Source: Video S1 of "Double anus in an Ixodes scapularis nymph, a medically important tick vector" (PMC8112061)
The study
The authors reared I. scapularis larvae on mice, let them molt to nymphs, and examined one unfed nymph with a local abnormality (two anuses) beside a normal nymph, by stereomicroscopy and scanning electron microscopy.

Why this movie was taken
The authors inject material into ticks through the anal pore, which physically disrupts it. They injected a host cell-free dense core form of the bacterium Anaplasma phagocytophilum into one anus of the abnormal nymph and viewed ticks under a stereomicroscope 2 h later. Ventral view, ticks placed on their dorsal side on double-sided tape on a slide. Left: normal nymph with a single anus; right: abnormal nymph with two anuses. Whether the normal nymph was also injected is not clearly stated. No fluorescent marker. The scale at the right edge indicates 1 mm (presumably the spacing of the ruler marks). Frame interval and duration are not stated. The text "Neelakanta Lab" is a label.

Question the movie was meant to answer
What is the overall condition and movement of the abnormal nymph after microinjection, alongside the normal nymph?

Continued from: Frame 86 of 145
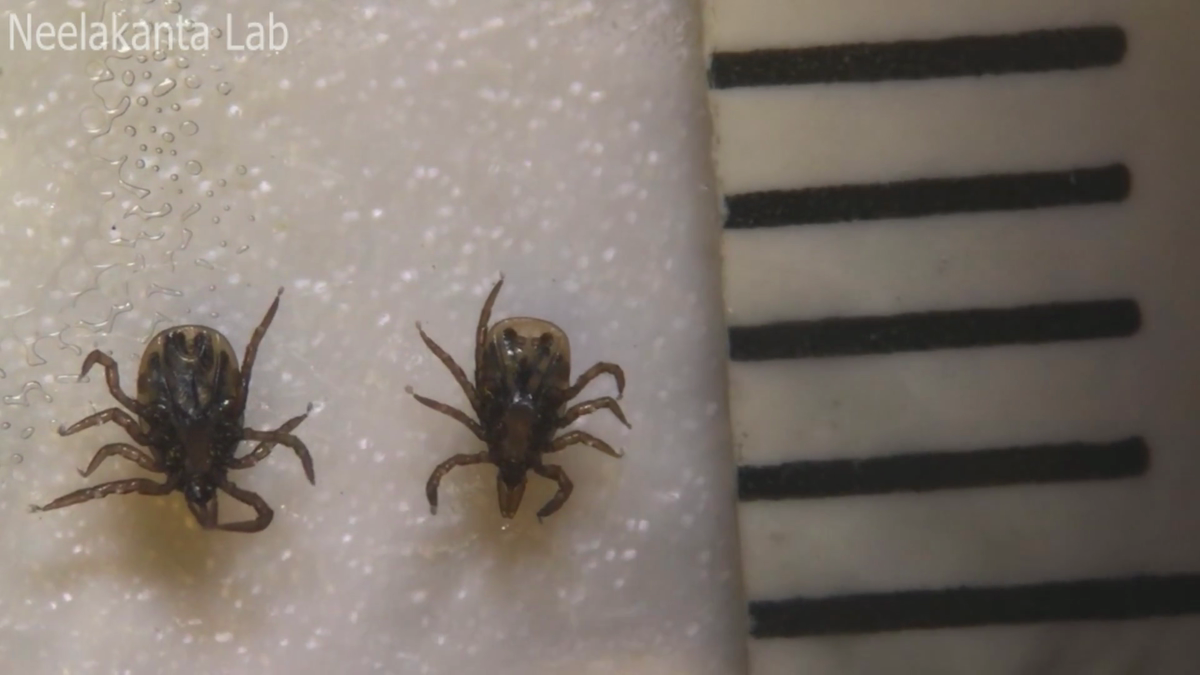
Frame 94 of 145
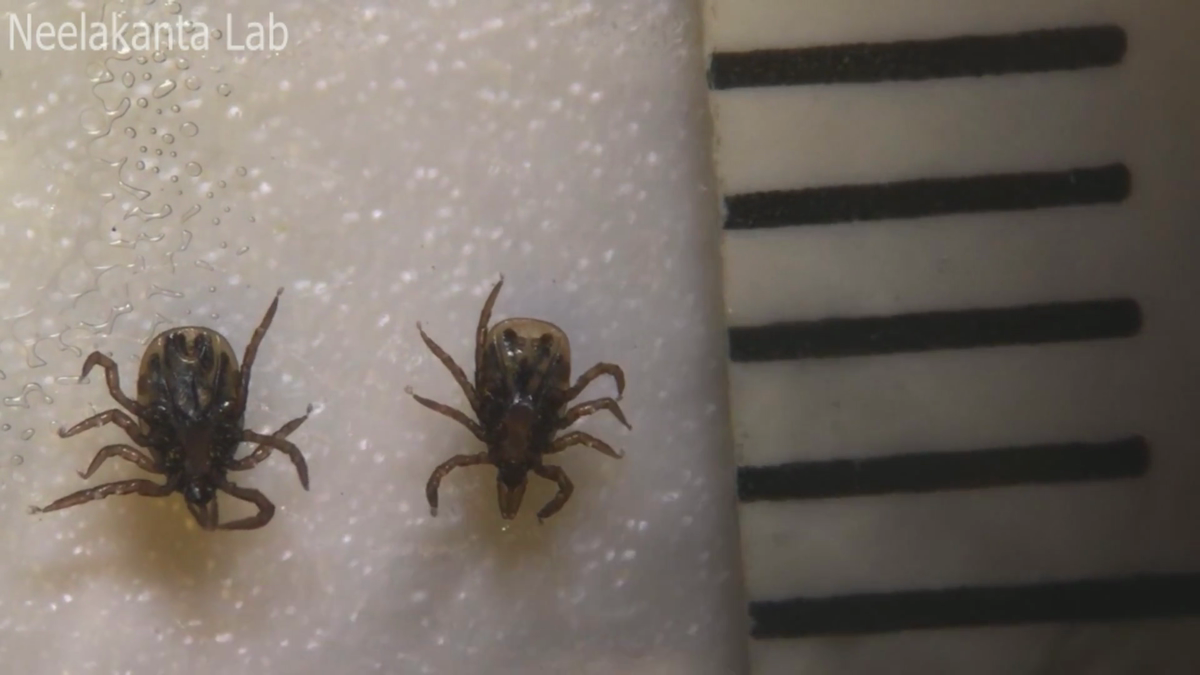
The normal nymph follows its single-leg stroke with a near-pause in which the leg mostly holds its new position, as it did after the earlier two-leg burst. On the side facing the other tick, the leg that swung across its neighbour keeps its arched bend. Its tip curls inward and slightly toward the mouthparts by about 0.05 mm, with no return stroke. The foreleg's bend drifts rearward by a similar amount, about 0.04 mm, while its tip stays at the end of the mouthparts. Two legs on one side are therefore still adjusting weakly. The curl and the drift are probably weak residual muscle activity, although passive settling of the joints could do the same. The hind leg and far-side legs stay in place, and no new righting effort begins.

The abnormal nymph shows no leg movement in this interval, and its body outline is intact in the dimming light. With its neighbour nearly still again, this pause does not help separate injury from rest or adhesion.

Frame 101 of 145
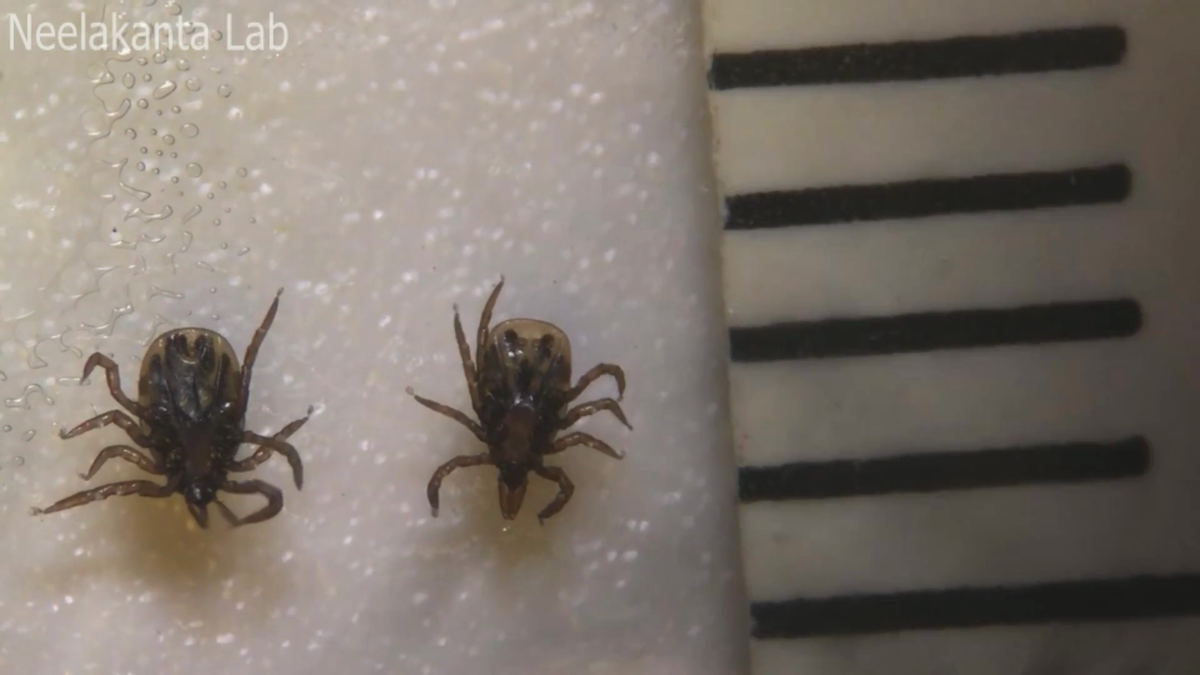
The abnormal nymph makes its first fast leg stroke, strong evidence that at least one motor pathway from its synganglion to the leg muscles still works 2 h after injection. On the side facing the normal nymph, the third leg swings rearward and inward until it lies almost alongside the hind leg, carrying its tip about 0.3 mm. After an initial hold, most of the swing happens quickly and then slows. The body and other legs stay nearly in place, so scene drift or general collapse cannot explain it. Muscles at the leg base probably drive the swing. This argues against complete paralysis and makes rest a better explanation for some of the earlier quiet, but one stroke cannot show normal vigour or righting ability.

The normal nymph stays quiet until the very end, when its foreleg swings outward and takes the near-side palp with it. The foreleg tip lies at the end of the palp, and the palp opens away from the rest of the mouthparts by about 0.1 mm. The foreleg tip has probably hooked or stuck to it; ticks do groom their legs (PMC9787772), but nothing here shows that the palp is being cleaned.

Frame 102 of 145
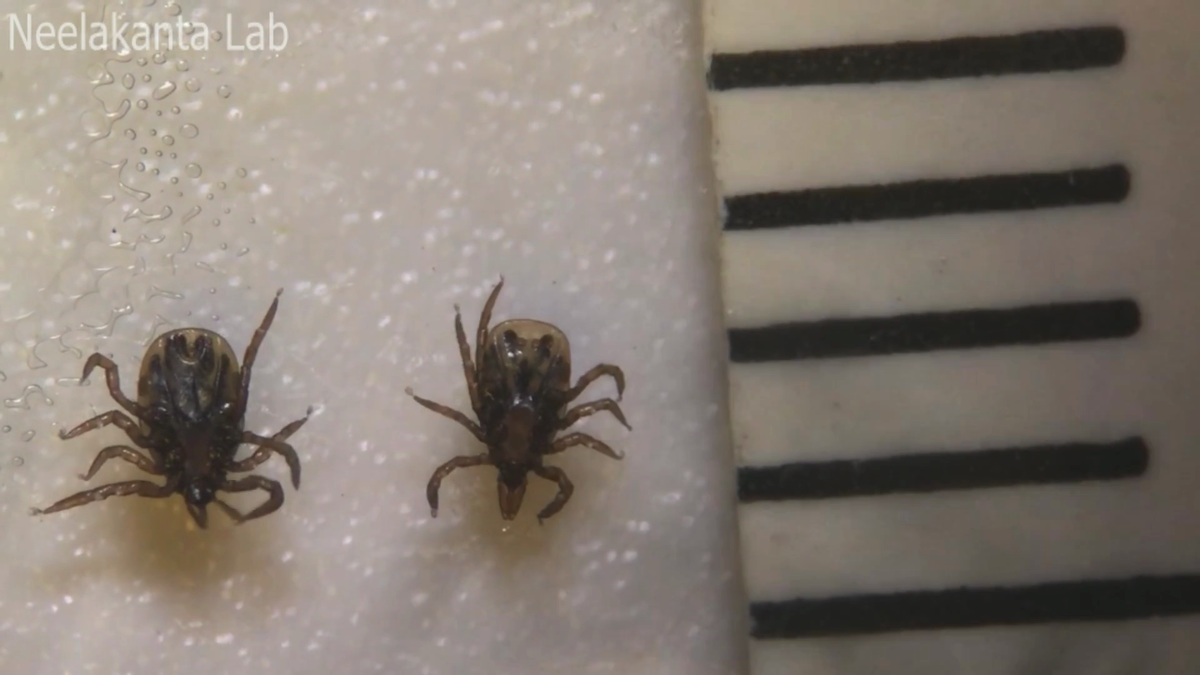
The abnormal nymph is still finishing its stroke. The third leg on the side facing the normal nymph creeps about another 0.01 mm inward toward the hind leg, far slower than the swing before it, and it does not spring back. A muscle still shortening weakly would do this, and so would a joint settling after the drive ends; one frame step cannot separate them. The body outline is intact, and the other legs stay in place.

The normal nymph keeps drawing its foreleg rearward, the bend moving about 0.04 mm in this single step, and the palp caught at the foreleg's tip is pulled farther from the rest of the mouthparts. The third leg's tip curls inward slightly, while the remaining legs hold position. This is clear activity of the foreleg, not a righting burst. Both ticks are thus moving gently, which supports the earlier conclusion that the abnormal nymph can still move a leg after injection.

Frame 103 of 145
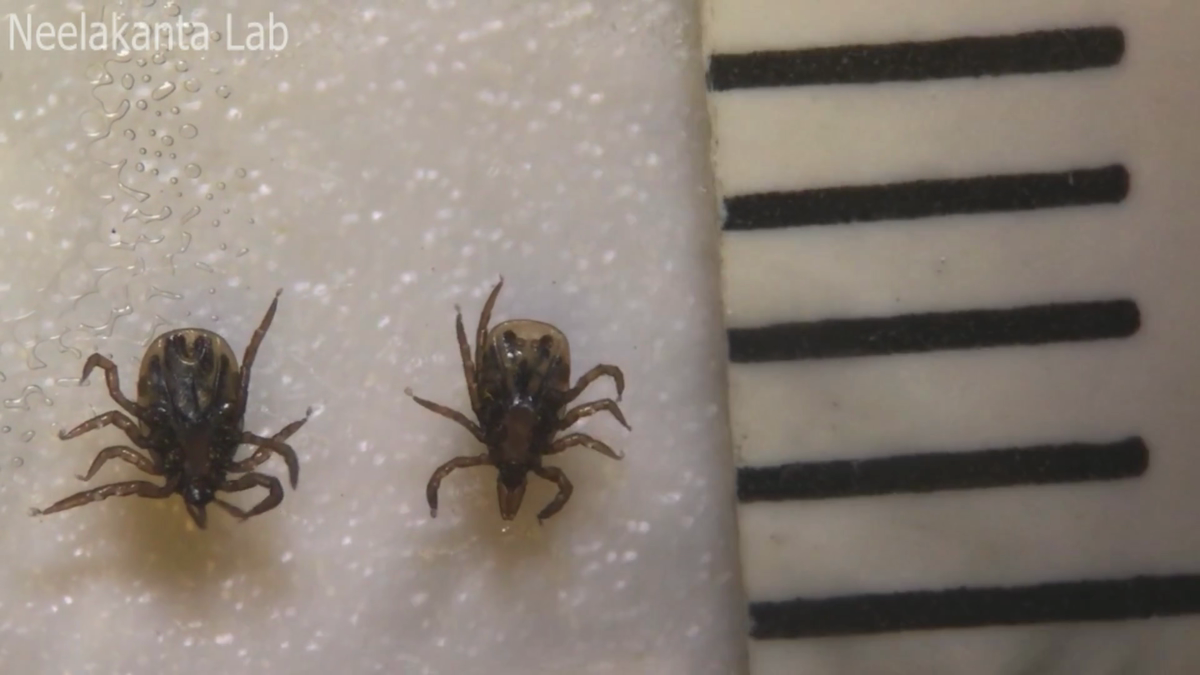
Both nymphs continue small leg movements over this single frame step; the brightening comes from the lighting, not the ticks. The abnormal nymph's third leg edges about 0.01 mm closer to the hind leg on the side facing its neighbour, with no recoil and no second fast stroke. It moves at about the same slow rate as in the last step, so the leg is drifting inward rather than locked in place. Mild muscle shortening or slow joint settling could each do that, and its body outline remains intact.

The normal nymph's foreleg bend also moves rearward by about 0.03 mm, more slowly than before, and its tip still holds the near-side palp out from the mouthparts. The rest of its legs barely change. The foreleg's slowing pull fits a movement nearing its end. Such small changes in both ticks say nothing new about injury from the injection.

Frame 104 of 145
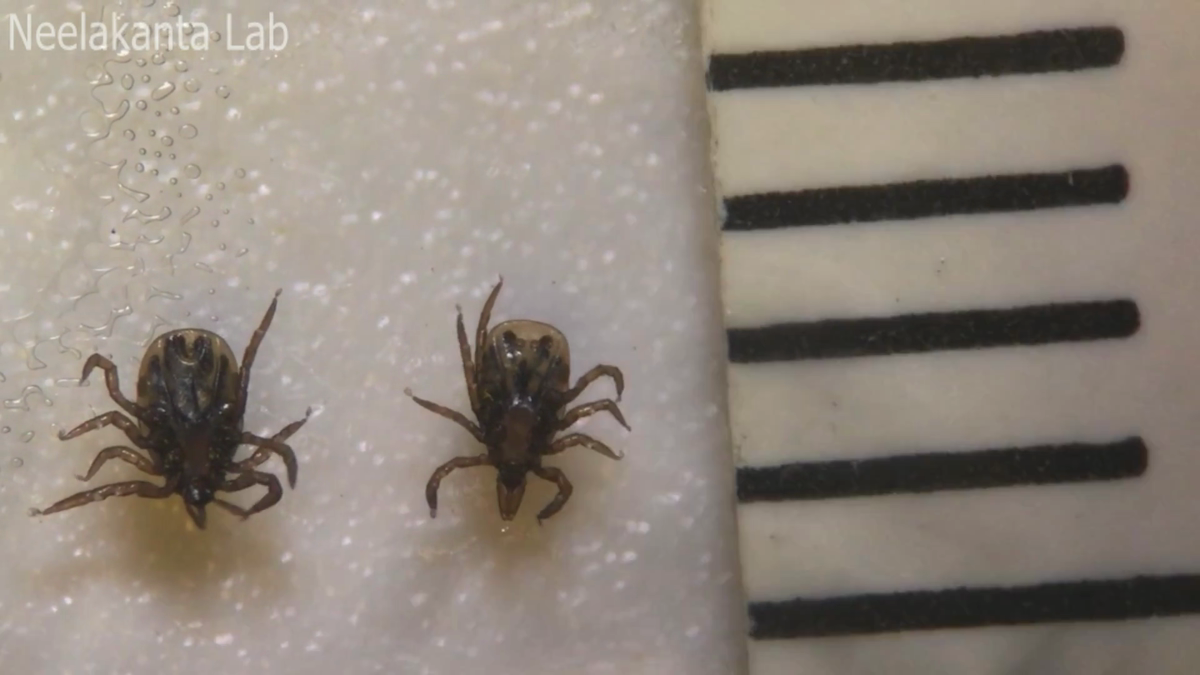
The abnormal nymph's third leg goes on edging toward the hind leg, by less than 0.01 mm in this step, while the largest change in the scene is in the lighting over the ruler rather than in either animal. The leg has now moved slowly in the same direction for several frames since its fast swing, without recoil. A quick elastic rebound is therefore unlikely; low muscle activity or slow settling of the joint could each produce the drift. Its body outline remains intact, with no visible leak or collapse.

The normal nymph's foreleg bend moves rearward by only about 0.02 mm, its pull still slowing, and the palp stays splayed at the foreleg's tip. Its other legs stay nearly in place. This shared gentle activity is too brief to show whether the abnormal nymph's stroke was isolated or the start of a bout.

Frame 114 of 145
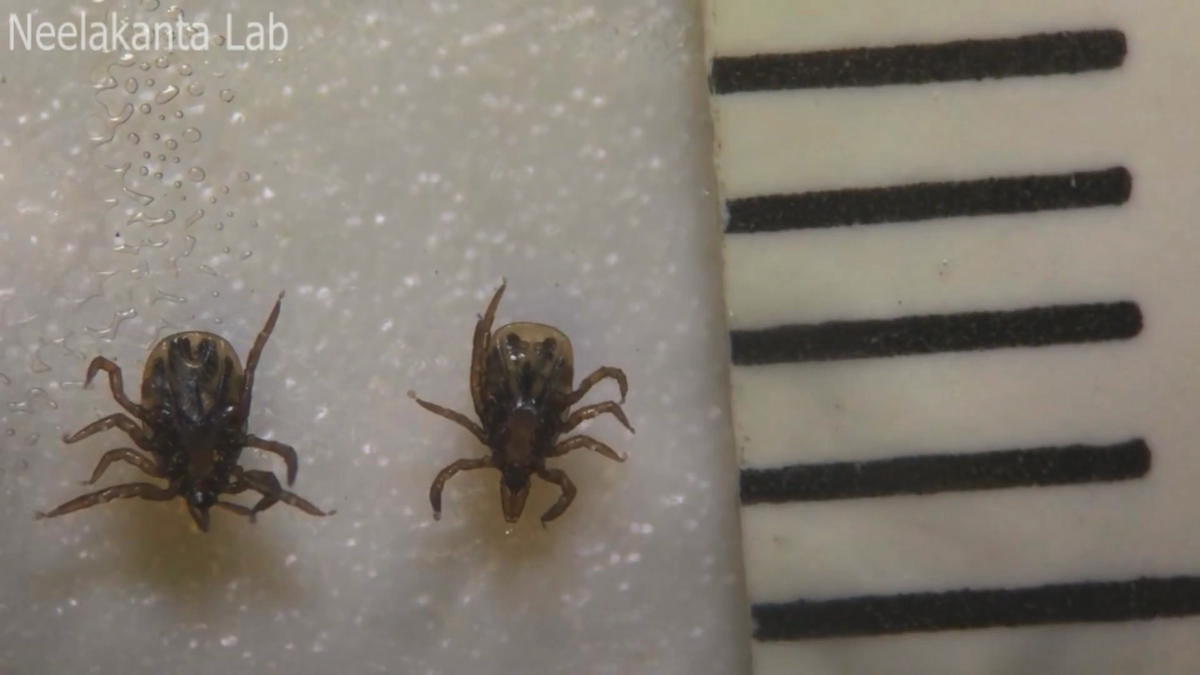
Both nymphs move again more clearly. The normal nymph sweeps the second leg on the side facing the other tick toward its mouthparts. The tip, which had pointed rearward across the third leg, travels about 0.7 mm, mostly in a blurred early stroke, and comes to lie outstretched across the foreleg. It then keeps creeping the same way without recoil, while the foreleg still holds the near-side palp splayed from the mouthparts. A base-joint swing by muscle would explain the sweep better than limb extension alone; it is probably another search for a foothold driven by the synganglion, and again it fails to turn the body.

The abnormal nymph draws its third leg steadily farther inward until it overlaps the hind leg and the gap between them closes, a shift of about 0.13 mm at the tip. This extends the slow drift that followed its first stroke and briefly quickens it, so the leg had never fully stopped. A settling joint would be expected only to slow down, so the quickening strengthens the case for working motor control after injection, but coordinated righting remains unshown.

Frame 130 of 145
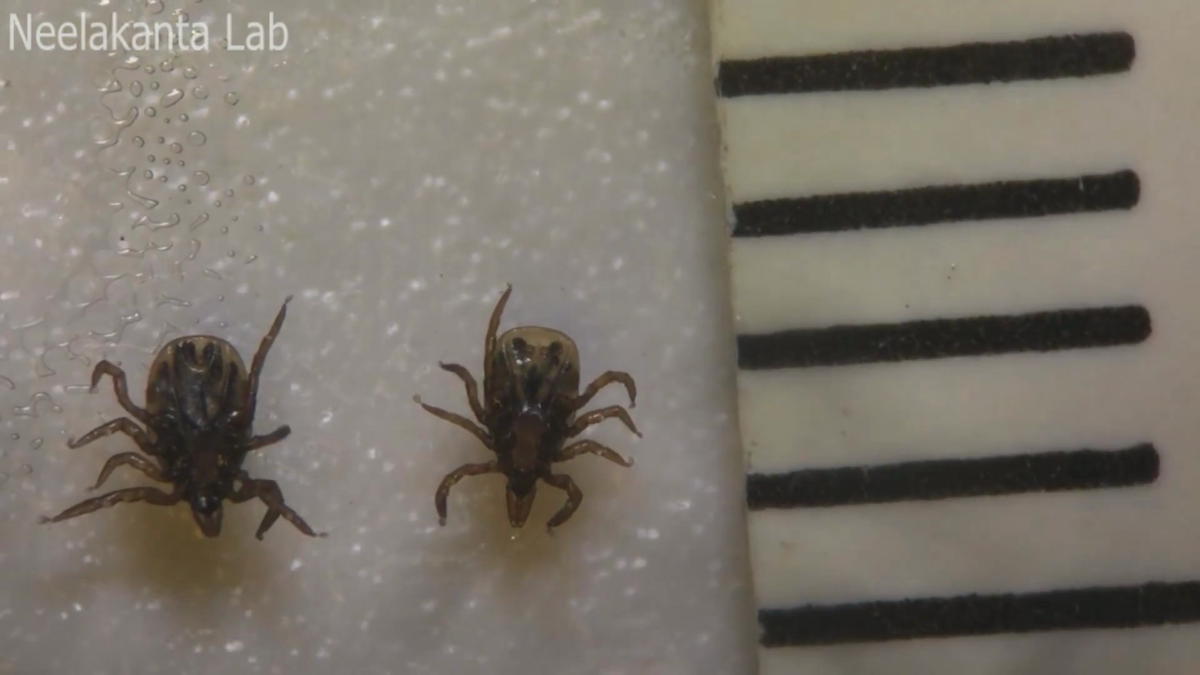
The abnormal nymph now reverses its leg stroke, good evidence that it can command movements in both directions at the same leg base after injection. After a short hold against the hind leg, the third leg facing its neighbour separates and swings outward and toward the mouthparts, bending in its outer part. Its tip travels about 0.45 mm and is still moving as the interval ends. Release of the muscle that had held the leg inward could begin such a return passively, but the new bend and the sustained swing make active flexion the better explanation. On the opposite side the hind leg's tip shifts outward by about 0.02 mm, near the limit of what can be followed; no righting is seen.

The normal nymph moves at about the same time. Its foreleg comes free of the near-side palp and ends beside the second leg, and the palp snaps back against the rest of the mouthparts within about two frames, probably by elastic recoil at its base. The third leg's tip meanwhile turns from forward to rearward. A shared disturbance could have prompted both ticks, but a single coincidence cannot show that.

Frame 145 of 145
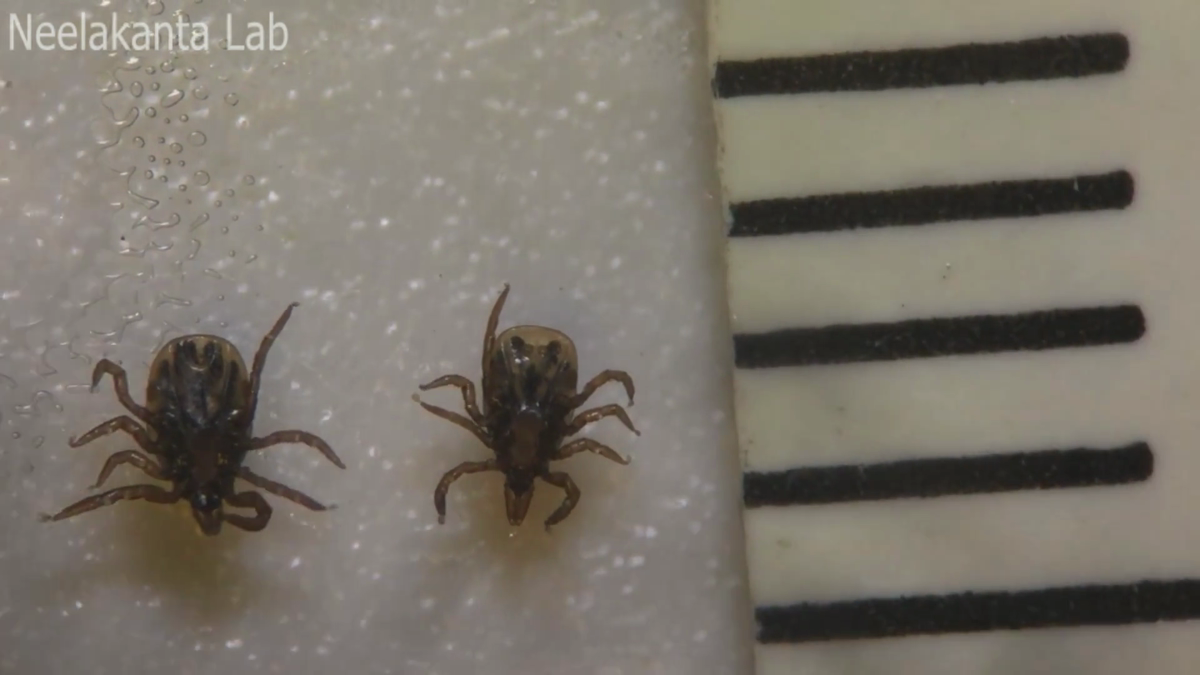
Both nymphs move their legs in the closing frames. The normal nymph, after a quieter start, makes a fast multi-leg burst late in the interval. On the side facing the other tick, its third leg opens outward by nearly half a millimetre and the second shifts about 0.2 mm rearward, while the foreleg curls back around the mouthparts. Extension in one leg alongside flexion in another argues for separate synganglion commands, not a general pressure change. It still does not turn over.

The abnormal nymph's third leg carries straight on with its reversed swing toward the mouthparts, its tip travelling another 0.24 mm or so. It bends further, slows, and comes to rest beside the second leg's tip shortly before the end. The leg has now passed its original splayed position, so this was more than a return to where it started.

This nymph is alive, with an intact outline and working control of at least one leg 2 h after injection. It moved less than its neighbour, but adhesion, individual variation or injury could explain that, and longer-term survival remains untested.

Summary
Two unfed *Ixodes scapularis* nymphs lie belly up. In ticks, the synganglion commands the leg muscles, while hemolymph pressure is thought to help extend the legs. No frame interval is given, so times are frame numbers.

The normal nymph moved its legs in bouts. It was active by frame 19, swept two legs on opposite sides in opposite directions around frames 31–42, and nearly paused at 44. Slow adjustments, mainly of legs facing the other tick, followed at 44–75. Single-leg sweeps came at 80–86 and 105–109, and a multi-leg burst at 138–143. These were probably attempts to find a foothold, but it never turned over. Between about 100 and 122 its foreleg pulled one palp away from the mouthparts; when released, the palp snapped back within about two frames.

The abnormal nymph made no stroke until frame 97, but one leg was not still: the second leg facing its neighbour crept rearward by about 0.1 mm over frames 1–80, at a slowing rate. At 97–101 the third leg on that side swung rearward, drifted farther inward until 114, and held briefly. It reversed from 119 and moved on toward the mouthparts until about 139, bending as it went. The strokes and reversal suggest muscles under nervous control; the early creep could be passive. Its body outline stayed intact.

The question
The movie answers partly. The abnormal nymph is alive, with working control of at least one leg, 2 h after injection. Frame 103 shows its third leg near the hind leg, whereas in frames 1–86 it was splayed; frame 145 shows it beside the second leg. No collapse or leak is visible. This fits published work in which about 90% of nymphs survived seven days after anal-pore injection (PMC7524789). It made strokes later and less than the normal nymph, whose changes appear in frames 44, 86, 103 and 145. That difference cannot be assigned to injection: there is one animal of each kind, no pre-injection record, unclear treatment of the normal nymph, and possible adhesion. Righting, walking, infection and longer survival are not shown.

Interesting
1. The abnormal nymph made strokes with only one of eight legs; a second leg crept, and the opposite hind leg's tip shifted about 0.02 mm during the reversal. Adhesion, rest or local injury could explain this. I am confident of the strokes and the creep, less of the hind-leg shift, and not of the cause. Filming before and after injection, off the tape, with sham-injected controls and gentle touch to each leg, would help.

2. Both nymphs moved close together in time around frames 97–109 and 119–123. A shared stimulus, such as vibration, breath or changing light, may have roused them. The abnormal nymph's first stroke began before the light over the ruler brightened, which argues against that cue, while the reversal came as the field was at its dimmest. Confidence is low, because the normal nymph moved often. Controlled puffs of air or carbon dioxide, vibration and light steps, given in random order, would test this.

3. Legs often slid on slowly after a stroke instead of springing back, as in the abnormal nymph at 101–104, whereas the released palp snapped shut. Leg joints may be held by muscle tone or damped by passive stiffness, while the palp base behaves like a spring. The movements are clear; the mechanism is a guess. Leg-muscle recordings, plus displacement of legs and palps after nerve block, could distinguish them.

